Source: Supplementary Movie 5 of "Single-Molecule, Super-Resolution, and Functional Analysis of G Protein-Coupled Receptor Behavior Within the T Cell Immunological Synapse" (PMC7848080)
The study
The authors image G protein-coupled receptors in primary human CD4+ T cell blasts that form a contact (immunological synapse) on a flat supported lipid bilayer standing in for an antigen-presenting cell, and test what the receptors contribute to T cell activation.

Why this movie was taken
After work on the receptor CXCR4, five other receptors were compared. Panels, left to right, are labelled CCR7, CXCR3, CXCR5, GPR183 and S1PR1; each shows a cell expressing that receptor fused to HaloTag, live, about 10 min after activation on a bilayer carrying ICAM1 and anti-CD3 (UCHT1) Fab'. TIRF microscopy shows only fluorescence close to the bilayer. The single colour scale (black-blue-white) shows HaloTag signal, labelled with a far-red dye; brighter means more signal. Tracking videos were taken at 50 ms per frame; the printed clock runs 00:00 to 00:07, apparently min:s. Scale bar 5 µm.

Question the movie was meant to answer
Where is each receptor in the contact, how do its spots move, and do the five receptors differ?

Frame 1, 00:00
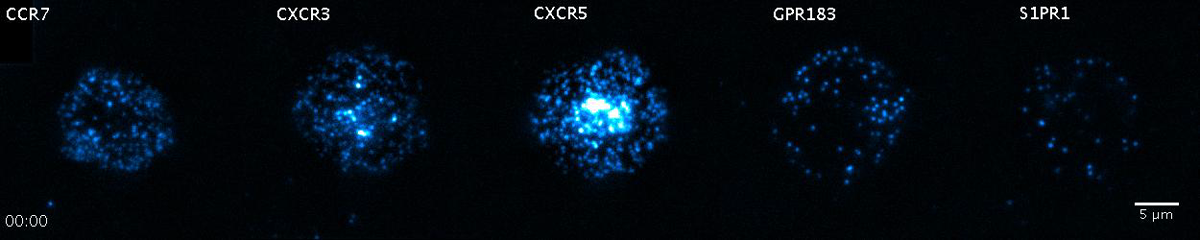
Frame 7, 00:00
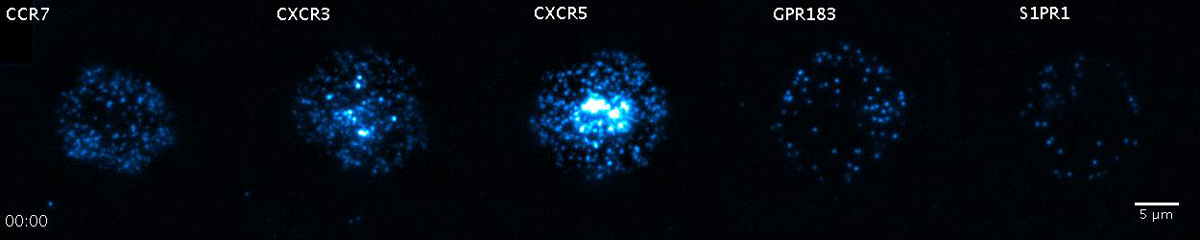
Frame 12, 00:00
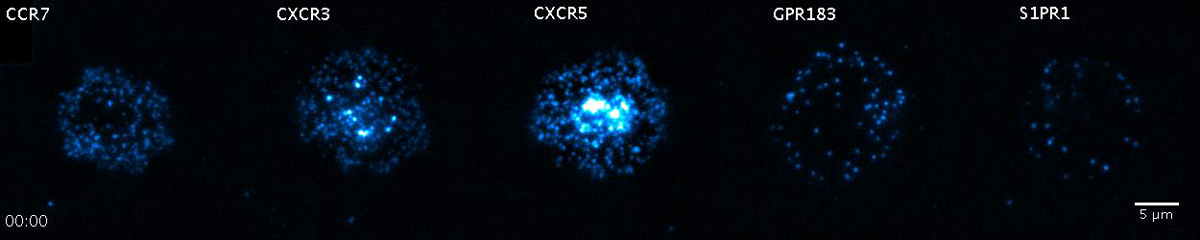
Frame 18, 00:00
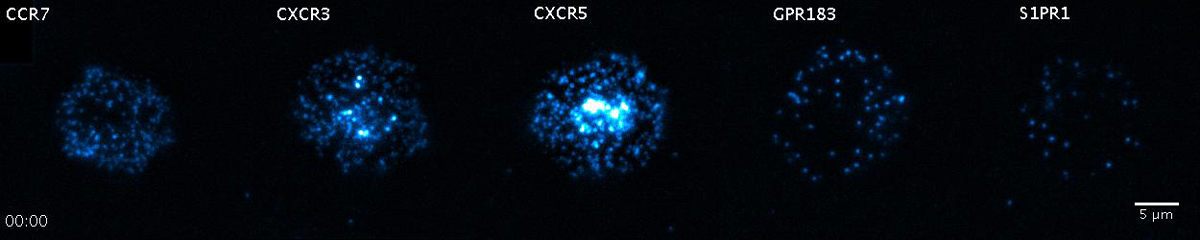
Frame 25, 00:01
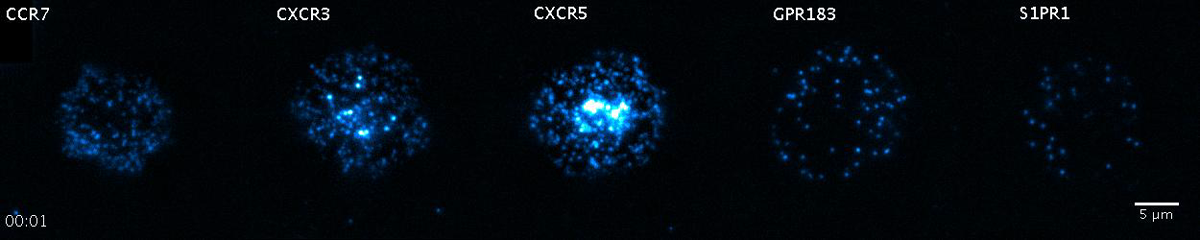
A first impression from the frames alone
Held CXCR5 drifts inward at about the speed of actin flow, while held CXCR3 does not. The frames and notes show longer-lived outer CXCR5 spots creeping inward at about 0.09 µm/s. One spot below the centre moves about 0.8 µm and ends at the central zone. CXCR3's bright sites keep their positions and spacing for seconds with no shared inward drift. The speed is close to published synaptic actin flow (0.088 µm/s, PMC2912367). Inference: held CXCR5 may be coupled to the moving cortex although no CXCR5 ligand is listed, while held CXCR3 sits in something not carried by flow, such as docked vesicles, coated pits or adhesion-anchored membrane. Different cells, or whole-contact contraction in the CXCR5 cell, could also explain it.

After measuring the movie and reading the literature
CXCR5 spots creep inward; CXCR3 contrast not secure
In the one CXCR5 cell filmed, slow-moving receptor spots drift toward the middle of the T cell contact at about 0.1 micrometre per second, but spots of CXCR3 in the one other cell drift inward too, only more slowly, and that difference does not survive correction for shrinkage of the contact.

A T cell contact is swept by a cortex of actin flowing toward its middle. The first reader saw lasting CXCR5 spots creep inward at about that speed while CXCR3 sites in a neighbouring cell stayed put. The tests that would decide this, both receptors in one cell, an actin marker, actin inhibitors and several cells, cannot be run on this movie. The one that can, correction for contraction of the contact, came out against the contrast.

The CXCR5 drift is real in the one cell filmed. Of 82 held tracks 70 move inward, in both halves of the movie; the stricter set of 58 gives 0.110 µm/s with no sideways component and holds in every sector and after removing whole-cell translation. A tracking-free correlation agrees and shows slowing toward the centre. A spot fixed to the glass does not follow, and injected spots read back correctly on average. The contact edge retracts at about 0.05 µm/s. Subtracting uniform contraction lowers the drift from 0.091 to 0.060 µm/s, still clear of zero.

The CXCR3 half fails as stated. Held CXCR3 also moves inward, 18 of 26 tracks, 0.036 µm/s with an interval that excludes zero. It is slower than CXCR5 by several track-level tests (p 0.0007 to 0.031) and its rim shows almost no flow by correlation. But the difference is not significant farther out (p 0.31), for dim spots (p 0.07) or after contraction correction (p 0.18), and there is one cell of each. Directed tracks in the CXCR3 cell have no inward preference (19 of 38), which may describe that cell rather than the receptor.

CXCR5 is not special. Held CCR7 moves inward in 17 of 21 tracks, and CXCR4 in 55 of 62 at 10 min in another movie. Only two of six CXCR4-variant cells show it clearly, and the resting cell, with ten tracks, is barely different from the 10 min cell (p 0.049) and not from the 30 min cell.

The cause is inferred. The speed and its decay resemble published actin flow, but no actin was imaged here, and the paper finds no pixel correlation of CXCR5 with F-actin.

The paper already reports inward transport of all five receptors, proposes actin-myosin coupling for active tracks and finds CXCR3 and CXCR5 dynamics comparable. What is left is a drift speed for held CXCR5 in one cell.

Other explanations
(1) Receptor-specific coupling, CXCR5 yes and CXCR3 no. For: p 0.029, 0.0007 and adjusted 0.031 by track; outer correlation near zero in CXCR3. Against: CXCR3 does drift (CI excludes zero), contraction-corrected p 0.18, outer zone p 0.31, dim spots p 0.07, one cell each, paper reports comparable dynamics over many cells. About 8%. (2) The CXCR3 cell has weaker or disordered flow. For: directed tracks 19 of 38 inward, against 72 of 91 in CXCR5, 23 of 26 in CCR7, 17 of 26 in GPR183 and 9 of 13 in S1PR1; part of its edge moves outward. Against: no flow marker. About 40%. (3) Bright CXCR3 sites are a different object (vesicles, pits). For: seven bright sites (amplitude about 45-70) at 3.1-4.5 µm, four lasting all 153 frames; the paper suggests vesicles for confined central CXCR4. Against: no marker, and brightness adjustment does not remove the difference. About 35%, not exclusive with 2. (4) Contraction of the CXCR5 contact as sole cause. For: about a third of the mean is removed by correction (-0.091 to -0.060), and edge speed is uncertain. Against: the remainder excludes zero and drift at 4-5.5 µm exceeds edge speed. About 20%. (5) Stage drift or tracking bias: against it glass spot, translation fit, tangential null and injections, <3%.

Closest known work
PMC7848080 (source, opened): nearest. Same receptors and cells; reports inward active transport of all five. Differs: no radial speed per receptor for the five, claims similarity. PMC2912367 (opened): synaptic actin flow 88.2 nm/s, slowing inward, carries TCR clusters by frictional coupling; Jurkat and ligated TCR, not GPCR. PMC5778112 (opened): actin flow 85-95 nm/s in Jurkat; integrin ligands slow it; actin itself, not GPCR. PMC12936205 and PMC10238861 (search abstracts only, not opened): outward microclusters with actin waves; similar advection of different proteins by cortical flow in worm zygotes. Left as new: a drift speed for held CXCR5 in one cell. Searches in checks returned no CXCR5-CXCR3 drift comparison.

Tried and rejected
Thresholded outlines for GPR183 and S1PR1 were unstable, so edge speed was measured for CCR7, CXCR3 and CXCR5 only. First injection control had a coordinate bug and recovered none; fixed in a check. First Video_3 analysis used a wrong scale, redone in a check. Radial correlations for sparse GPR183 and S1PR1 were unreliable. No repeated frames. The bright CXCR5 centre may saturate on display, so conclusions use r>2.5 µm. Tests that cannot be run here: both receptors in one cell, actin marker, inhibitors, more cells.

